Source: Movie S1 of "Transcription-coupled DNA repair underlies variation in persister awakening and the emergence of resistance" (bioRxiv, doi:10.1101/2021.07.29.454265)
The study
The authors treat stationary-phase Escherichia coli (strain BW25113) with the fluoroquinolone antibiotic ofloxacin, wash it away, and study how DNA-repair genes affect the recovery of persisters, the small subpopulation that survives the drug and can later form new populations.

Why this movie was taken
It belongs to the single-cell time-lapse analysis of recovery. Cells were treated with 5 µg/ml ofloxacin for 5 h, washed twice in warm LB medium and spotted on an LB agar pad without the drug. The strain is not labelled; the text cites Movies S1-S2 together for wild type and DNA-repair deletion mutants (uvrA, uvrB, uvrD), so this may be wild type or a mutant. Single panel, phase contrast, 100x objective, no fluorescent marker; bacteria usually look dark on a grey background. Frames are about 15 min apart; the printed clock (top right) runs from 5.8 to 1090.5 min. No scale bar is visible. In such movies the authors measured cell length over time and noted when division planes appeared.

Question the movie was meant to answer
What do individual cells do over time in fresh nutrients after ofloxacin, and do they all behave alike?

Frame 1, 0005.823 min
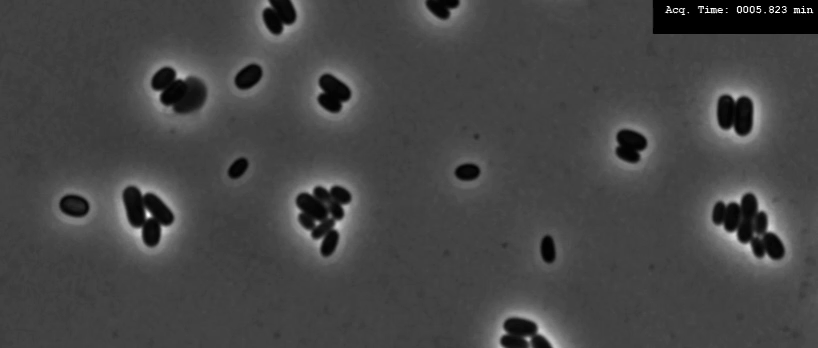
These E. coli are starved, drug-exposed cells that have just been returned to food. In stationary phase they make little new DNA, RNA or protein, and division on the way into starvation leaves them as short, stubby rods. Ofloxacin traps gyrase and topoisomerase IV on DNA they have cut; in other work, lasting damage emerges when replication, transcription or repair machinery meets these complexes and frees the broken ends. Fresh LB therefore poses a test: growth restarts while the chromosome may still need repair. RecA-driven SOS signalling normally induces repair genes, including uvrA, uvrB and uvrD, and SulA, which blocks FtsZ so that cells lengthen without dividing. The movie asks which cells regrow, filament, divide or die.

At about 6 minutes, nearly all cells, alone or in small clusters, are still short and separate, with no filaments, so a filamentation response is not yet visible. Most are uniformly phase-dark, meaning they retain dense cytoplasm and a largely intact envelope, but this cannot distinguish persisters from doomed cells. One pale, swollen, rounded body beside two dark cells has probably lost wall integrity and cytoplasmic density. One isolated cell has a paler interior, perhaps from altered cytoplasm, though its fate is open.

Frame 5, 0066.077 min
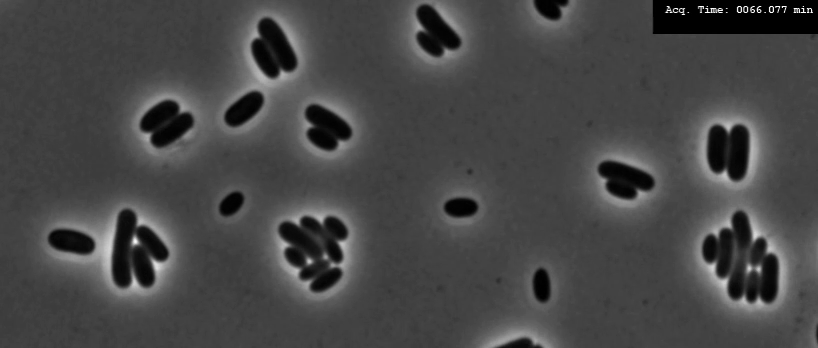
The cells are leaving starvation: most have restarted biosynthesis and are lengthening, so ofloxacin has not stopped them from making protein and envelope. Growth runs mainly along the long axis, as expected when MreB-guided synthesis inserts wall into the cylinder. It is already under way by 36 minutes but uneven. The longest cell of the left-hand trio has nearly doubled, as has one partner of the right-hand horizontal pair, while their neighbours lag. The small isolated cells are also awake but slower: they lengthen only about 1.2- to 1.3-fold and thicken slightly, so part of their early growth restores girth. Because touching cells share the same medium, the difference probably lies in each cell's physiological state or damage.

No clear division is visible. SOS-induced SulA could be holding FtsZ back, but a stubby starved cell must also enlarge before its first division, so these lengths do not yet show filamentation.

The swollen body collapsed to faint debris by 21 minutes, supporting lysis. The pale-centred cell darkened and elongated, so its altered interior was not a sign of early death.

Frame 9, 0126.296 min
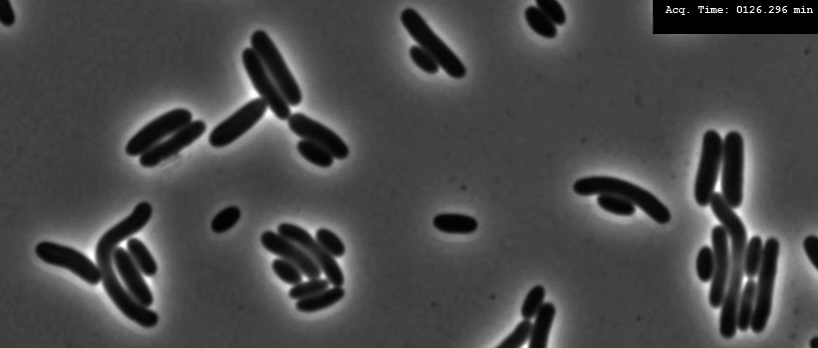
The fastest cells are now filamenting: they keep adding wall and cytoplasm without completing division. Over this hour the long cell of the left-hand trio has roughly doubled, and the long partner of the right-hand pair has grown about 1.8-fold, steadily, with no constriction visible. Two hours in LB would normally allow several divisions, so recovery from starvation alone no longer explains these lengths. SOS-induced SulA blocking FtsZ is the likely cause, perhaps helped by SlmA where unsegregated DNA occupies midcell, though neither is visible here.

The population's spread has widened. Small partners beside filaments lag, and of the two small isolated cells one lengthens by about a third and the other by about a sixth, so they are awake but may be limited by deeper dormancy or by damage.

Filaments bend as they lengthen against neighbours: one in the right-hand cluster reaches the vertical pair by 96 minutes, deflects and the pair splays. No further cell visibly lyses, but elongation proves only active biosynthesis, not chromosome repair or persister survival.

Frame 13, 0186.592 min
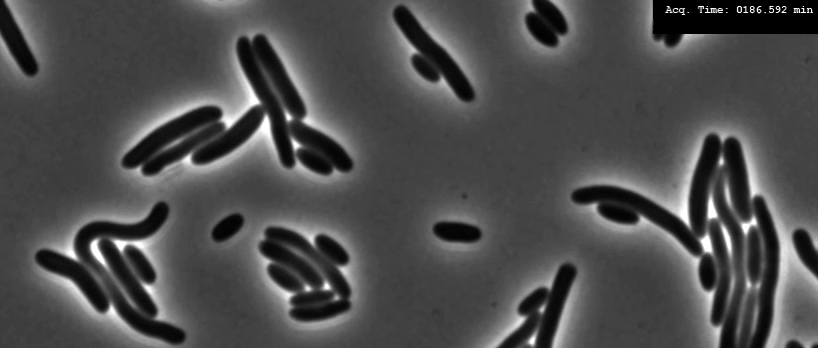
The filaments are still building envelope and cytoplasm without dividing, so growth remains uncoupled from division. The long cell of the left-hand trio has lengthened about 1.6-fold this hour, less than in the hour before, and is about six times its starting length with no visible constriction, enough mass for at least two missed divisions. This strengthens the case for a division block, probably SOS-induced. A doubling time near 90 minutes is slow for E. coli in warm LB; DNA damage may be limiting biosynthesis, but pad temperature is unknown.

More cells are joining them: one rod in the upper cluster has grown about 1.7-fold and pushed past its partner, which gained much less. The small isolated cells lengthen by only about a tenth.

The trio's filament folds around its neighbours as both poles move outward, consistent with wall insertion along the cylinder rather than at the poles. No lysis is visible; the paler look of packed filaments is probably phase halo, not cytoplasmic loss.

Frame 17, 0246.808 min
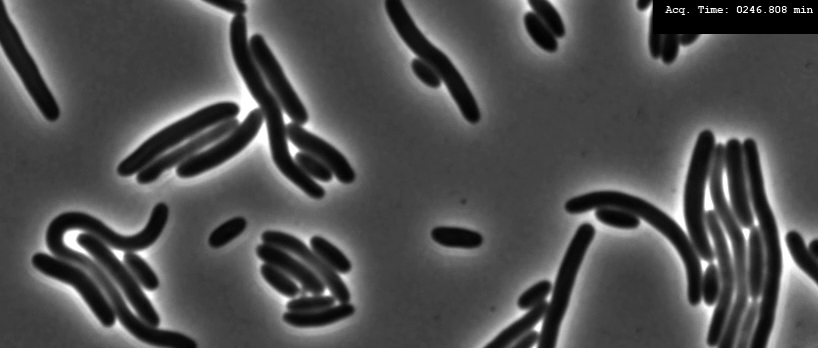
After four hours in LB, filamentous cells are still converting nutrients into length and have not completed a division. The upper-cluster filament has lengthened about 1.5-fold this hour, while its long partner has gained less than a tenth, so partners continue to diverge. No new constriction is visible, consistent with sustained SOS inhibition of FtsZ, though phase contrast cannot show SulA or DNA repair.

The trio's filament adds wall along its body: its free pole stays nearly fixed while its bend bulges steadily outward, probably because friction with the pad and neighbours resists sliding. The arched filament near the right-hand bundle likewise curves down alongside its neighbours, and a bundled filament slides past others, bringing their ends nearly level.

The small partners touching these filaments barely lengthen. The two small isolated cells now diverge: one has nearly stopped after doubling its starting length, while the smaller one beside the small cluster gains about a sixth and is speeding up slightly. All remain phase-dark, so they have not lysed, but slow repair and irreversible arrest cannot yet be told apart.

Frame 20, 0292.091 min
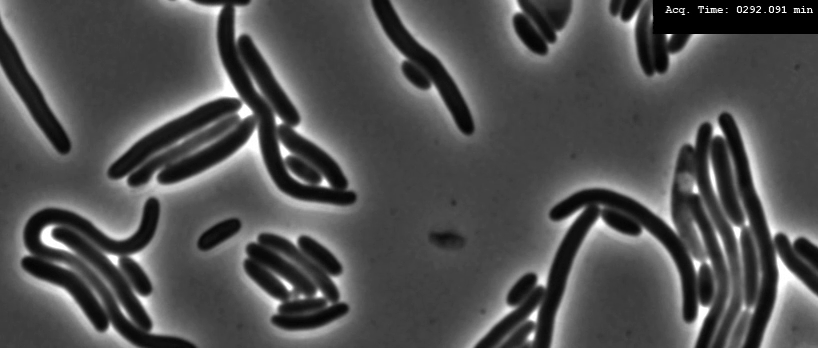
Cells are now dying hours after the drug was removed, by losing envelope integrity. In the right-hand bundle, a long filament develops a pale band across its width by 262 minutes, then fades along much of its body and shortens slightly while its neighbours grow past it. This order suggests a local membrane or wall failure followed by loss of turgor and cytoplasm. One small isolated cell stays dark until 277 minutes, then collapses to a faint remnant within 15 minutes. It had doubled its length in the first three hours and then almost stopped, so it was a cell that woke, stalled and failed rather than a dormant one. A pale, swollen body also appears beside the upper-edge pair, probably another failing cell.

Filamentation therefore does not guarantee recovery. Unrepaired breaks could disrupt envelope synthesis, or SOS could induce lysis genes in defective prophages; neither is visible here.

Other filaments keep elongating without visible division: the arched cell extends downward, and the upper-cluster filament's pole bends outward around its neighbour. The other small isolated cell also keeps lengthening, about 1.15-fold in these 45 minutes.

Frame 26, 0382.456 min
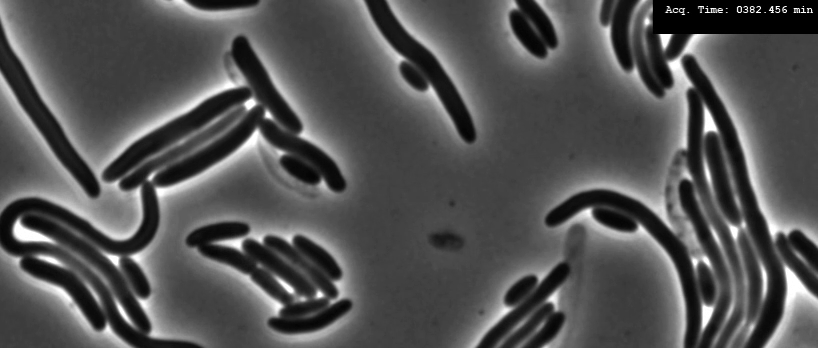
Lysis is now removing filaments that had regrown well, so vigorous elongation does not predict survival. The long upper-cluster filament, among the fastest growers, drops from phase-dark to a faint ghost between 292 and 307 minutes; the straight filament under the arch does the same between 337 and 352. Each lost its cytoplasm within one frame interval, whereas the failing bundle filament fades to a grainy shell over more than an hour, suggesting slower leakage. Touching neighbours stay dark, so lysis reflects each cell's internal state. Envelope stress or prophage lysis genes remain possible causes.

Survivors keep elongating: the left-edge filament and the tallest bundle filaments extend steadily, and the trio's bend bulges outward.

Two slow starters are now growing well. The remaining small isolated rod lengthens about 1.3-fold at a steady pace. The outer cell of the small cluster accelerates and roughly doubles, meets that rod by 352 minutes, and has a notch near its middle at 382. This may be the first division, perhaps after SOS relaxes and FtsZ is freed, but separation is not yet certain.

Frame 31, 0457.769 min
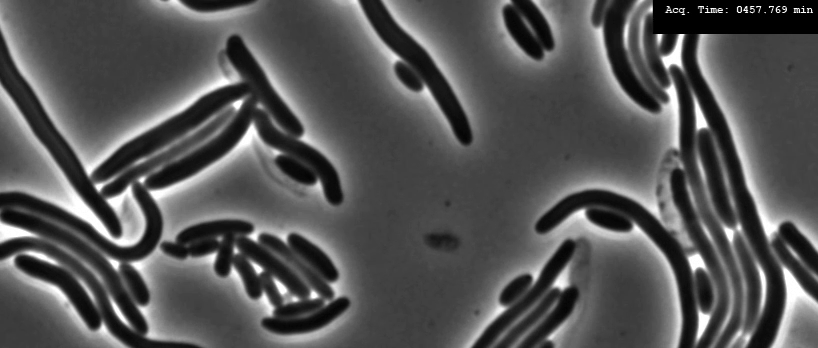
Recovery to cell division has begun in one lineage: the notched outer cell of the small cluster has divided, confirming the suspected first division more than six hours after return to LB. New septa follow quickly. Short, separate rods are visible by 412 minutes, and about five lie in its place by 457. Their combined length has grown only about 1.5-fold, so division is now outpacing growth and cutting an elongated cell back toward normal size. SOS has probably declined enough for SulA to be degraded and FtsZ rings to form between segregated chromosomes, though neither is visible. The daughters swing apart and push outward as they grow.

This cell was a slow starter, whereas the faster filaments remain undivided. The left-edge filament, the tallest bundle filaments and the outer cell of the upper-right bundle keep elongating, so division remains blocked in them despite active biosynthesis. No new lysis is evident, and earlier ghosts persist. Whether every daughter remains viable is still open.

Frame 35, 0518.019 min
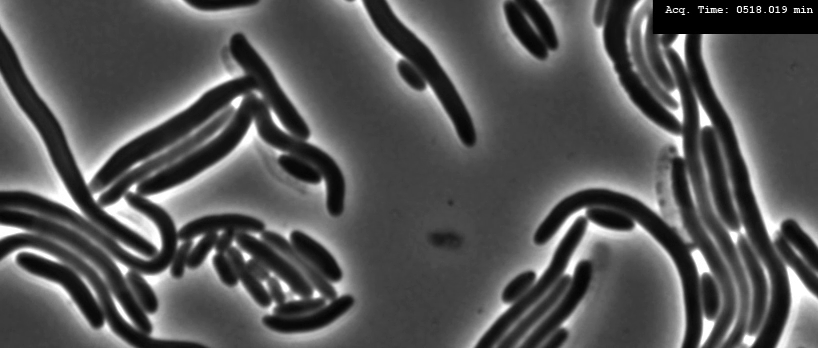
The dividing lineage keeps recovering: its daughters can grow and divide again, so the first septa were not an isolated event. One short rod narrows by 488-503 minutes and lies as two offset segments by 518, probably a completed division. It lies beneath a curved long neighbour, the once isolated small rod, which is a separate cell and still undivided. Other small rods lengthen, pivot and pack side by side, consistent with SOS having fallen enough for FtsZ rings to form repeatedly, though repair itself is not visible.

The outer upper-right cell elongates and by 503-518 minutes gains narrow notches, in places on both flanks, so these are more likely early division constrictions than envelope damage. The other filaments show no constriction and differ in growth. The left-edge filament extends steadily, meets the trio filament's bend and turns along its inner wall. Two filaments beneath the arch also advance, one reaching the arched cell. The long filament with one small partner, however, barely lengthens, so its biosynthesis may be failing.

No new lysis is clear; the small dark partner cells remain nearly arrested.

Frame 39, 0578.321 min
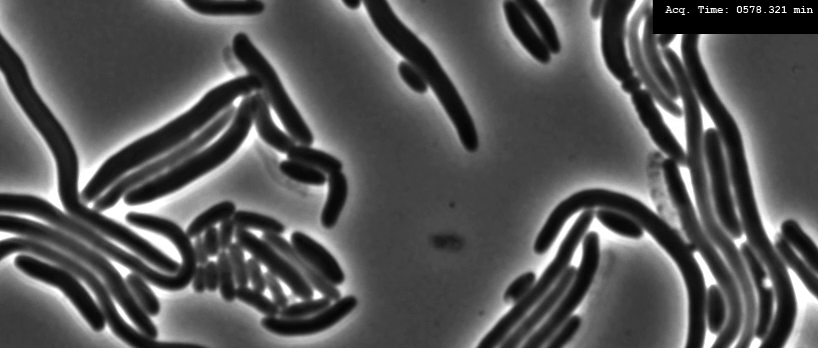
Division is spreading to cells that had stayed undivided, so their block is reversible and recovery is not confined to the first lineage. The once isolated rod lying over that lineage cleaves at its middle between 518 and 548 minutes, making it a second, independent recovering cell, and again one that had grown slowly. The scalloped outer cell of the upper-right bundle deepens its notches and by 578 resembles a chain of rods. The bent filament in the upper cluster also splits at its kink between 563 and 578 minutes. Falling SulA could free FtsZ to assemble at several gaps between segregated nucleoids, though the DNA is not visible.

In the first dividing lineage, short rods beneath the curved cell divide into end-to-end pairs, so the daughters keep cycling.

Meanwhile, the left-edge filament lengthens undivided, pushing along the trio filament's bend and buckling near its neighbours. Low in the right-hand bundle, filaments buckle and part locally without a septum, likely from growth under confinement. The long filament with one small partner and the small dark cells remain nearly stalled. No new lysis is clear.

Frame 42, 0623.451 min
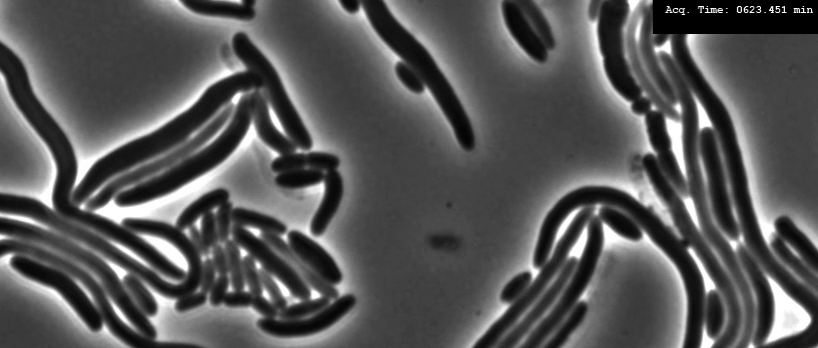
Cells released from the division block are now separating into independent rods. The scalloped upper-right cell breaks up between 593 and 623 minutes, with clear gaps between its segments, which confirms that the notches were septa. One product is a tiny round body, so some septa probably formed close together or near a pole, and it may lack a chromosome. In the upper cluster, rods from the kinked filament swing apart; the middle one turns to lie along the small static partner and is constricting by 623 minutes. The first dividing lineage keeps packing in short rods. At the top edge, the tip of another slender filament grows into view behind a horizontal rod.

The outermost filament of the right-hand bundle stays undivided and buckles outward to a sharp point, likely from growth under confinement.

One member of the small upper-edge pair pales abruptly at 623 minutes, probably beginning lysis. The long filament with one small partner remains stalled, so recovery, arrest and probable death still coexist.

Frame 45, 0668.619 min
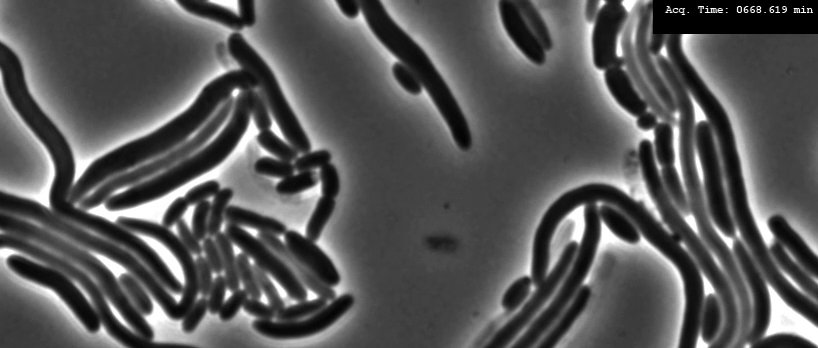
Cells that have regained division now keep cutting themselves into shorter rods, returning toward normal size. Most rods from the kinked upper-cluster filament split within these 45 minutes, with little gain in total length. Excess mass accumulated during the block probably lets FtsZ rings form at successive sites without a full doubling between divisions. The once isolated rod's lineage also continues: its curved upper daughter divides between 653 and 668 minutes, so this second slow starter has sustained division too. The long upper-right segment also separates into two rods, while the tiny round body barely grows, consistent with a chromosome-free product.

Death continues alongside this recovery: one filament beneath the arch turns to a pale shell between 623 and 638 minutes, after hours of elongation, while its touching neighbours stay dark. The failing member of the upper-edge pair remains pale, supporting lost integrity.

The left-edge filament pushes further into the trio filament's bend, sharpening it, still undivided. The stalled filament and its small partner hardly change, so nutrient access alone does not restore growth.

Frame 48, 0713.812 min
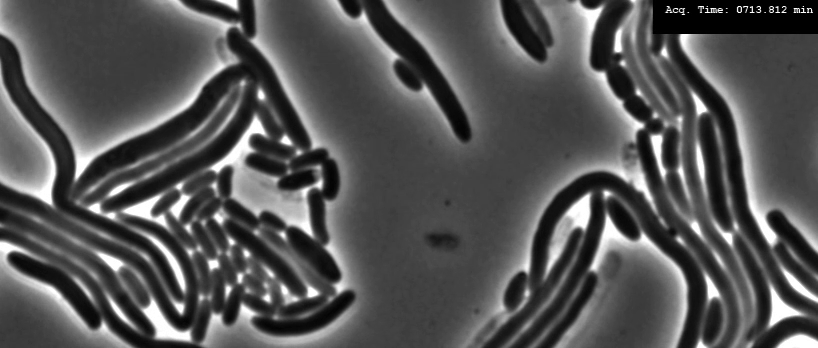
The recovered lineages are now cycling as small populations, with division still keeping up with or outrunning elongation. In the once isolated rod's lineage, the other first-generation daughter, at the upper border of the mass, divides unequally by 683 minutes. In the first lineage, slender rods in the centre split into markedly shorter cells by 698. The unequal cut is probably a leftover of filament-like chromosome spacing, with FtsZ using an off-centre gap between nucleoids. Daughters of the two lineages pivot, slide into free space and begin to intermix, easing the compression. In the upper cluster, one rod swings free of its end-to-end partner at 698 minutes while two others lengthen in parallel. The scalloped upper-right lineage divides again, and another very short piece appears near one septum, perhaps a second DNA-poor product.

The filaments remain undivided. Those beneath the arch advance and the arch rises with them, probably from their pushing plus its own growth. The left-edge filament changes little, and the stalled filament and small dark cells remain almost static. No new lysis is clear, so re-entry into division remains a property of particular lineages rather than a population-wide response to nutrients.

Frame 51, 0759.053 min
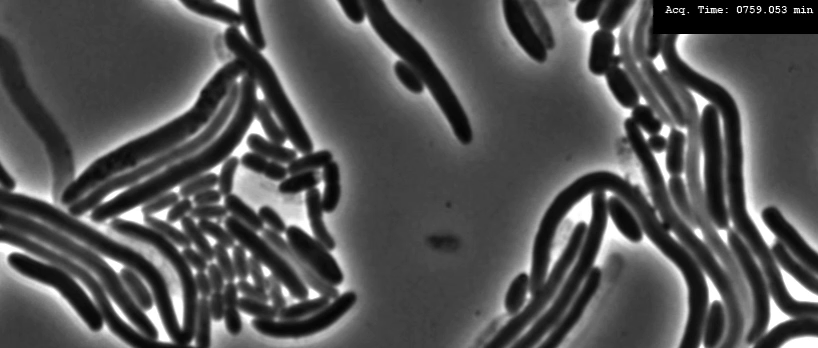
The left-edge filament, the most persistent elongator among the undivided cells, has now lost envelope integrity. It is still phase-dark at 744 minutes, but by 759 its free part has greyed and the part wedged along the trio filament is a pale ghost. The loss reaches along the whole visible length within one frame interval, as expected if the cell had remained one continuous compartment: a single breach can kill all of it, whereas septa would have confined the damage. Touching neighbours stay dark, and poles of adjacent filaments move into the space it gives up, showing that its turgor had been holding them back.

In the same interval a long filament in the right-hand bundle begins to pale along its length, the start of another failure. The broad filament beside the left-edge cell becomes mottled with dark granules, clearer from 744 minutes. These may be protein aggregates or condensed cytoplasm, perhaps an early sign of failure, but it remains intact.

Recovered lineages keep cycling: the central mass packs in more short rods, an upper-cluster rod constricts near its middle, and the upper-right chain separates further into rods and tiny round products.

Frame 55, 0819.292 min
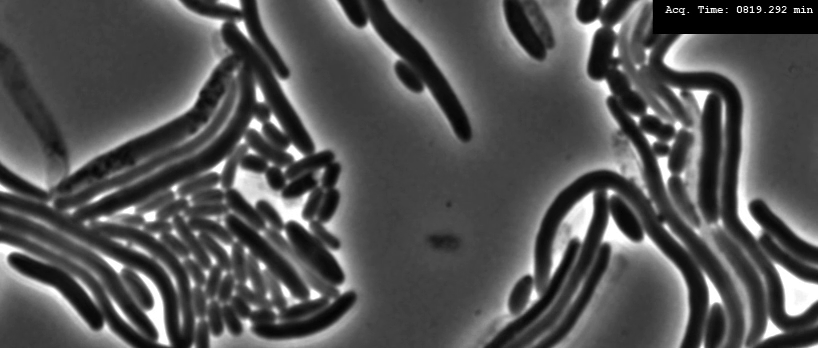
Undivided filaments keep failing while the recovered lineages keep dividing, so the two fates now differ even between touching cells. In the right-hand bundle, the long filament that began to pale at 759 minutes fades to a diffuse shell, mostly by 789. Its loss takes two or three frame intervals, slower than the left-edge collapse. Its dark neighbours persist, and short rods from the upper-right lineage close in on it. A filament in the upper-right bundle also looks uniformly pale by 804, probably another loss. The broad mottled filament pales between its granules, strengthening the case for failure, probably through leakage that leaves condensed or aggregated cytoplasm behind. The left-edge ghost empties further, leaving sparse grains.

One stout rod in the upper-right chain notches by 804 minutes and is two cells by 819, while rods around the upper-cluster pocket split into shorter ones. The central lineages spread and pack more tightly, with no obvious loss.

The outermost right-hand filament sharpens its bends almost to right angles, as expected if it still inserts wall between constrained ends. The stalled filament and its small partner remain static, so persistence of a dark cell still does not signify recovery.

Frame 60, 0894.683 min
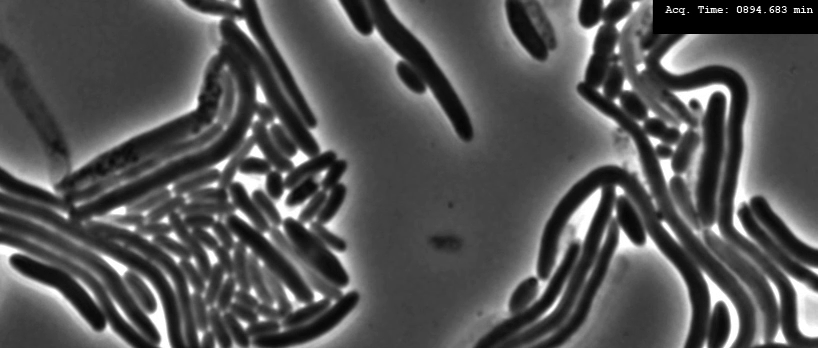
The recovered lineages have slowed: few divisions are evident over these 75 minutes, and their rods change mostly by slight elongation and rearrangement. A deeply notched rod in the upper-right lineage keeps its constriction without visibly separating, and the tiny products barely grow. Crowded daughters may be depleting nutrients locally and re-entering stationary phase, although residual damage could also limit them.

Food is probably not exhausted everywhere, because several undivided filaments still advance. The slender upper-cluster filament extends steadily along its neighbour, a cell beneath the arch reaches further upward, and another pole at the right edge draws nearly level with its partner. The filament bordering the upper-right lineage pushes its pole outward past the rods and bends, consistent with elongation plus sliding.

No new lysis is clear. The mottled filament keeps its granules and outline, so if it is failing, it is doing so slowly rather than by sudden rupture. The stalled filament and its partner stay static.

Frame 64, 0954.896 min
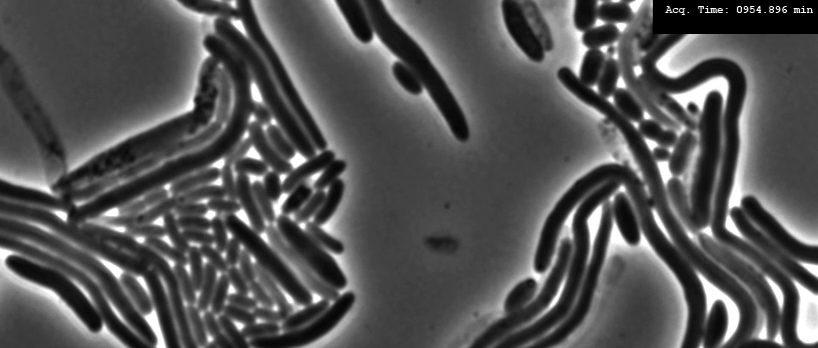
The undivided filaments are still making envelope, and their growth has become a mechanical contest. One filament beneath the arch extends until its pole meets the arched cell. Then, between 924 and 954 minutes, its tip slides along the underside and its shaft buckles into a sharp bend. This suggests that new wall is being inserted along a body pinned at both ends, so the filament bends when it can no longer advance, though a forming septum could also act as the hinge. The trio filament's pole advances past the mottled filament, the slender upper-cluster filament reaches the central mass of rods, and the filament bordering the upper-right lineage pushes further outward. A left-bundle filament also kinks sharply, though a septum there cannot be excluded.

The recovered lineages keep dividing slowly as they rearrange: in the central mass a long rod near the upper margin becomes two and several slender rods shorten by division, while upper-right rods turn and the deeply notched one still does not separate. This and continued filament elongation argue against general starvation, although crowded rods may be locally limited.

One right-bundle filament looks paler and grainier, possibly the start of leakage, but no cell clearly lyses. The stalled filament and its partner remain static.

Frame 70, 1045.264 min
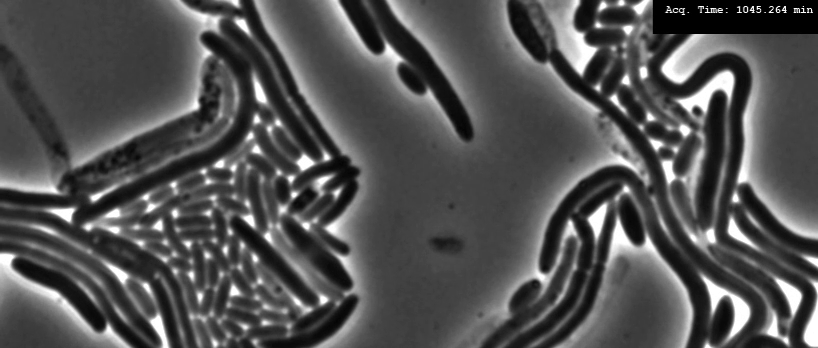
Division is now reaching filaments that stayed blocked for about 16 hours, so their arrest was long but reversible. Beneath the arch, the buckled filament separates at its sharp bend by about 1000 minutes, leaving its tip as a rod against the arched cell's underside. Narrow notches then appear further down this filament and in its neighbour, so the bend was probably a septum acting as a hinge under compression. The slender upper-cluster filament narrows partway along from about 1015 minutes, probably another septum. SOS may be relaxing late in these cells, letting FtsZ act, or slowing growth may be giving division time to catch up; neither is visible.

The central lineages keep adding rods slowly, including a long one near their middle that is two cells by 1045, and a stout upper-right rod gains a midcell notch.

The filament bordering the upper-right lineage keeps elongating, and its pole reaches the upper-edge pair. The dark member of that pair becomes mottled, possibly an early sign of failure. The grainy right-bundle filament keeps its outline but opens a pale gap just behind its pole, so its cytoplasm is probably pulling back or leaking there rather than bursting. The stalled filament and its partner remain static.

